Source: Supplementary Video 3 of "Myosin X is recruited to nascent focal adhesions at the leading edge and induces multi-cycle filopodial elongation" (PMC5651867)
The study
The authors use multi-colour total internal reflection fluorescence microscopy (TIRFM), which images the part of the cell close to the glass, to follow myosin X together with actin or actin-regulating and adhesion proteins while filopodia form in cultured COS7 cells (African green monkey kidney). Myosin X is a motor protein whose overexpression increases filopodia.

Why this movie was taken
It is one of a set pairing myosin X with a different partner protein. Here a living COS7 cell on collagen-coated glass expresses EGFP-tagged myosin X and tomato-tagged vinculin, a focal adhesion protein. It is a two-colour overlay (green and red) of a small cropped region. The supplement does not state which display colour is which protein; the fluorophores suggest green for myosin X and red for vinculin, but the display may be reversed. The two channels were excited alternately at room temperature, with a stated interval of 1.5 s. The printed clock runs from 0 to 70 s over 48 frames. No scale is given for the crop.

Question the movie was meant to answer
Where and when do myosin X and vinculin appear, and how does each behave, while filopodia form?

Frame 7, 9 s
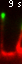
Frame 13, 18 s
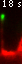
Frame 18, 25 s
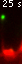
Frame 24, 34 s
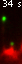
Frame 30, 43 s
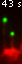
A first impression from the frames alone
A filopodium starts from an existing vinculin-rich adhesion: myosin X gathers at its outer edge, slides, then leaves without the vinculin. Seen: the vinculin band is present by 7-9 s. A distinct myosin X focus appears on it at 21-24 s, slides sideways until about 25-27 s, then stops sliding and moves straight outward from about 28-30 s. Equally bright vinculin beside the focus lacks myosin X signal, which argues against bleed-through. Inference: the adhesion may serve as a platform where actin barbed ends converge and capture the motor, and the end of sliding may mark the moment the bundle is committed to protrude. The order of events and the slide-to-protrude switch are the strongest content of the movie, but this is one event.

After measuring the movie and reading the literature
Myosin X gathers on vinculin, then leaves it
In one filmed event, a motor protein called myosin X collects at the edge of a patch already containing the adhesion protein vinculin, shifts a short way sideways, and then moves out at the tip of a new cell protrusion while most of the vinculin stays behind, as the source paper itself reports.

This is one event in one vinculin movie, and three tests the causal reading needs cannot be run on it: a vinculin-poor margin for comparison, unclipped red with single-label controls, and an actin channel. One test that could be run came out mixed. Over 75 boxes around the site, vinculin leads myosin X by a median of two frames at a quarter of the rise but by zero at half. Red is clipped and the two colours are exposed 1.5 s apart, so the exact lead is unresolved.

What is seen is simple. Vinculin is already present in the margin and keeps brightening. A faint myosin X strip appears at its outer edge, and a compact focus stands out at 21 s, well above noise. The patch is better called a growing one than a finished adhesion. Bleed-through does not explain the focus: equally saturated red columns differ several-fold in green, and green later departs while red stays.

The slide is modest. The focus drifts about two pixels, perhaps a quarter of a micrometre, while already moving outward with the advancing edge. A second weak spot suggests redistribution may contribute. Then lateral motion nearly stops and outward motion more than doubles. This is a gradual turn, and I do not read a commitment point into it. The vinculin band does not clearly narrow here, although the authors show narrowing in other events.

In three of the four other movies opened, actin, Arp2/3 or integrin-b1 gathers before the myosin X focus leaves, one event each, with a median lead of two to four frames. Only the actin movie shows clear long sliding. The fourth starts too late.

The source paper already reports this. Its title and abstract state recruitment to nascent adhesions and clustering by lateral movement. Its results say vinculin gathers first and stays mainly at the root. Figure 2E is this movie and Figure 2F plots it; Figure 1 shows vinculin at the base and not the tip.

On cause, the paper's own knockdowns weigh against vinculin as a necessary platform: filopodia number was not significantly changed by either vinculin or either integrin-b1 siRNA, while both Arp2/3 siRNAs lowered it. Knockdown was partial, so this is not decisive. Actin assembly as the shared upstream cause is the more likely reading, but it is inferred. The only thing left over from the paper is a two-pixel lateral track.

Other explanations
1. Actin assembly is the common cause, with vinculin and myosin X both following. For: actin and Arp2/3 lead in 1 event each; Arp2/3 siRNA lowers filopodia number with 2 of 2 sequences whereas vinculin and integrin-b1 siRNA do not (Fig. 4C). Against: no actin channel here; knockdown was partial (blots). About 60%; compatible with the description above, rival only on cause.
2. Edge thickening or closer contact in the TIRF field makes the red rise. For: brightness depends on contact, and the band moves with the edge. Against: localised, long-lived bright band; vinculin marks adhesions in these cells (Fig. S1). No membrane or volume marker. About 15%.
3. Bleed-through. Against: green varies 11-59 among equally clipped red columns and departs while red stays. Under 3% for the focus; a few counts of crosstalk in the early faint strip are possible, with no single-label control.
4. The slide is redistribution between puncta or drift of an advancing oblique edge. For: about 2 px, second spot, edge advance. Against: peak moves from x 8 to 11 over frames 15-18. About 40% as a contributor.
5. End of sliding as a commitment point. Against: outward motion is already under way, and the authors' distance trace rises from about 18-19 s without a pause. About 8%.

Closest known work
Nearest, opened: PMC5651867 (source): same event, order and model. Left over: only a measured lateral drift of about 2 px.
PMC10790087 (opened at passages): Myo10 constructs imaged live during filopodial initiation and elongation; tail loss cuts number and length; no vinculin imaging in the passages read.
PMC2910478 (opened at passages): B16F1 filopodia moving laterally, vinculin on stationary but not lateral ones; follows whole filopodia, not an initiating focus.
PMC2064760: attempted, not in the open collection, not used.
Abstracts only: PMC6345628, PMC8456781, PMC7682986: related adhesion and filopodia work, not the same result.

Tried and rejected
- Bleed-through as source of the focus: rejected.
- Duplicate frames: none, minimum difference 2.5 grey levels.
- Fixed-frame lead of 1-3 frames from one box: does not survive as a firm number across 75 boxes.
- Narrowing of the vinculin band in this movie, which my first draft stated: withdrawn.
- Backward tracking in the actin and integrin movies wandered into the cell body; fixed sites used instead.
- Fading of red after frame 40 follows initiation and was not separated into bleaching, focus or disassembly.
- Not testable: vinculin-poor margin control, single-label control, unclipped red.

